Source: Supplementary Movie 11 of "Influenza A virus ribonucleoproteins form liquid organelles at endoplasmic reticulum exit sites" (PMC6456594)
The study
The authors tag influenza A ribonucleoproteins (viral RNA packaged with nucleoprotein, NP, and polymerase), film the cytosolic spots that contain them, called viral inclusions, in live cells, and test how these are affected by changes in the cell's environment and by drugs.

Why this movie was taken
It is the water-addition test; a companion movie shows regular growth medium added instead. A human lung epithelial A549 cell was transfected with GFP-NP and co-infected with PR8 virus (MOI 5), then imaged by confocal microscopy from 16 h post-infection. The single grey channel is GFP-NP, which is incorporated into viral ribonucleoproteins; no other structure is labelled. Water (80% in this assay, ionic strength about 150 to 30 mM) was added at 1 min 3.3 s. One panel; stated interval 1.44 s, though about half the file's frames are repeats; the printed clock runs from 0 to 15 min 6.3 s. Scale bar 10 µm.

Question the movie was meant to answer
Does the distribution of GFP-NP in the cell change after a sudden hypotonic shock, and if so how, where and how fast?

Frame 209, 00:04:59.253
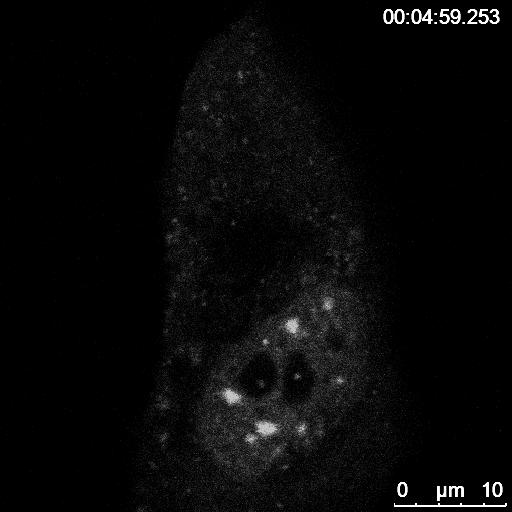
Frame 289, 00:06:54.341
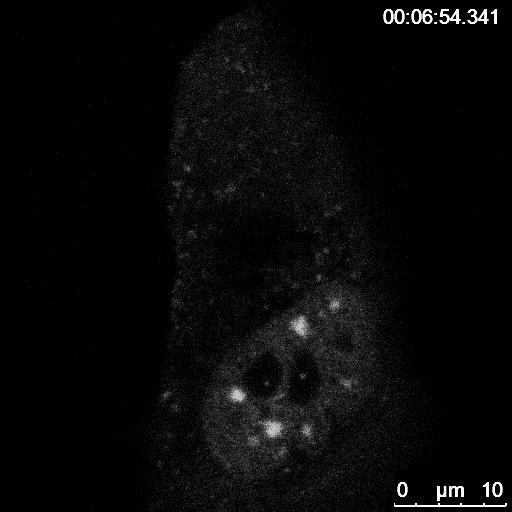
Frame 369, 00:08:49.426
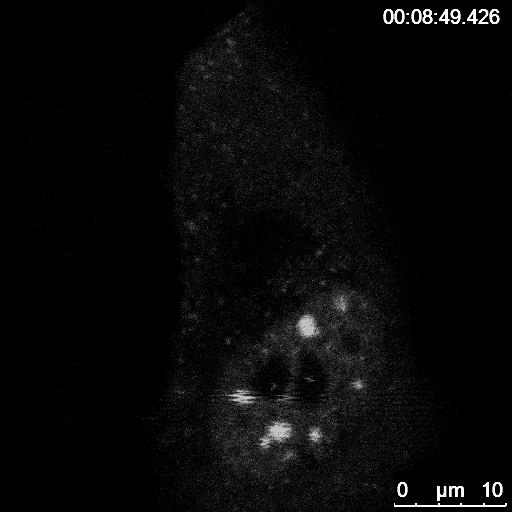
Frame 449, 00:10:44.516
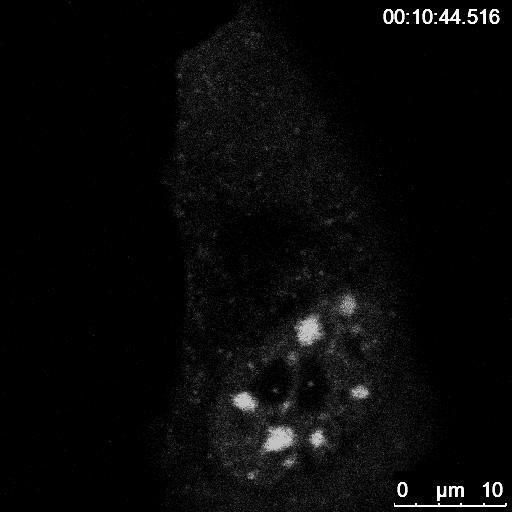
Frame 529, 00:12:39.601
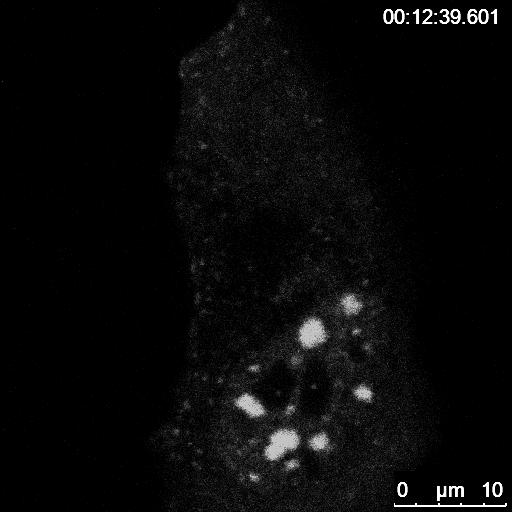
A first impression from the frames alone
Nuclear NP bodies shrink, regrow and end with a more depleted haze than before water. Seen: the bodies lose about half their summed light by about 5:45-6:00, then regrow about 2.3-fold by 14:00. During regrowth the haze around them drops by about half, so the oval edge that was clear at 5-7 min almost vanishes by 13-14 min. Bleaching cannot brighten the bodies. Inference: volume recovery explains regrowth, but simply returning to the starting state would not leave the haze so poor. The nucleus may now condense NP more readily than before, through lower salt, ion loss during volume regulation or NP modification. Alternatively, soluble NP may be leaving the nucleus or bleaching faster than the bodies.

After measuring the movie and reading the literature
Nuclear flu-protein bodies shrink, then regrow in water
In one flu-infected cell filmed after water was added, six of six bright clumps of viral nucleoprotein in the nucleus shrank and then grew back with no reported return to normal medium, while clumps in the cytoplasm stayed mostly dissolved.

What speaks against the finding comes first. It rests on one cell in one plane, without a volume marker. In the medium movie, three of three nuclear bodies also dim near 6 min and rebound two- to threefold. A second water cell, with a different label, does not give a secure repeat: its nucleus coarsens late, but so, less, does its saturated control.

Influenza nucleoprotein (NP) gathers in small cytosolic inclusions, the paper's subject, and in larger bodies in the nucleus of this GFP-NP cell. After water, six of six tracked nuclear bodies fall to 24-64% of their earlier light, then rise two- to fourfold by 11.5 min; two end above their starting value. Summed, they go from 303k to 103k and back to 345k. Cytosolic puncta fade and barely return.

Is it focus? In the medium movie, haze and bodies recover together (three of three), as they would when a plane slips back. In the water movie, haze falls as each body grows (six of six), although opposed slow trends make that easy to obtain. At a known focus jump in the same movie, both drop together. A dot in the right nucleolus, which drops at three of three known jumps, declines slowly through the cycle without dipping and recovering. I put a real cycle at about 65% and focus at about 25%.

The haze claim is overstated. From 6 to 11.7 min nuclear haze falls 21-26% while cytosolic haze is nearly flat, and its loss covers about half of the gain in bodies. Haze was fading before water, and the nuclear-to-cytosolic ratio only returns to its start (1.9, 2.6, 1.9). A nucleus that now condenses NP more readily is not supported.

The likeliest cause is dilution followed by volume recovery; this is inferred. The nearest paper shows cytoplasmic MxA condensates reassembling spontaneously in hypotonic medium in the same cell line; nuclear Mx1 bodies also dissolve in hypotonic buffer. What is left as new is the viral protein, in the nucleus, regrowing during continued shock.

The source prints the change in Fig. 3a without comment. Supplementary Fig. 2 shows only fixed endpoints of untagged virus, without evident nuclear bodies, so these bodies may depend on GFP-NP overexpression. In peer review the authors found total nuclear NP unchanged at 10 min and called it resistant; a total cannot reveal movement within the nucleus. Several cells, z-stacks and a volume dye would settle it.

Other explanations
1. Focus excursion causing most of the cycle (about 25%). For: 3 of 3 nuclear bodies in medium Movie 10 dip and rebound 2.1-2.7-fold at the same clock time, other puncta sharpening as these dim; slow decline of the focus dot here. Against: haze sign opposite (6 of 6 versus 0 of 3), dot does not dip and recover, all six bodies change in step.

2. Nucleus condenses NP more readily than before water (about 10%). For: summed body light over haze about 18,000 at 13.4 min against about 7,100 before. Against: only 2 of 6 bodies exceed their pre-water light at 11.5 min; saturation; bleaching; late focus change; nuclear/cytosolic haze ratio only returns to baseline; 14b haze not depleted (25th percentile 116, 104, 109, 106).

3. Bleaching as sole cause of haze loss (under 10%). For: medium Movie 10 nuclear haze fell 13.9 to 8.7 in 7 min (focus mixed in). Against: cytosolic haze nearly flat here; bleaching cannot enlarge bodies. Volume recovery could concentrate cytosol and hide bleaching, so a contribution is likely.

4. Export of soluble NP (about 15%, contributor). Cytosolic haze does not rise, but bleaching could hide it.

5. Fusion or merging (about 10%, contributor). Lower bodies touch, but isolated bodies also gain.

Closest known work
Nearest: PMC9655878 (opened). MxA condensates in A549 dissolve within 1-3 min at one-fourth to one-half tonicity and spontaneously reassemble 7-15 min later. Same: cell type, time scale, no isotonic return. Differs: host protein, cytoplasmic, new structures, uninfected cells.
PMC11011872 (opened): same in oral cells with a crowding dye and inhibitor evidence for volume recovery.
PMC7939456 (opened): nuclear murine Mx1 bodies dissolve in hypotonic buffer and reform on isotonic return.
PMC2771073 (opened): nuclear GFP-NP alone is slow, faster in active RNPs; no osmotic test in the passages read.
PMC10154025, PMC10607852 (opened): influenza follow-ups; hypotonic test of cytosolic inclusions only, in the passages read.
PMC7921423 (not opened; abstract): ASK3 condensates in hyperosmotic stress.
Left as new, if real: influenza NP, inside the nucleus, regrowing largely at the same sites during continued shock. Not found in 8 searches of titles and abstracts.

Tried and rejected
- 'More depleted than before water': rejected on the nuclear/cytosolic ratio and pre-water fading.
- PA-GFP movie as a full repeat: withdrawn; the step from the pre-movie to the after-movie appears in water and medium pairs alike. What remains is late coarsening: CV 0.163 to 0.25 in water, 0.156 to about 0.20 in saturated medium control.
- Left nucleolar dot as focus marker: withdrawn, it rises at known focus jumps.
- Threshold nuclear area in the main movie: unstable (about 8k to 22k px). Body spacing: does not follow simple swelling.
- Movie 10 as bleaching correction: focus excursion, stage shift, different zoom.
- 13b as quantitative control: 5-26% of nuclear pixels saturated.
- Repeated frames: none in the decoded set.

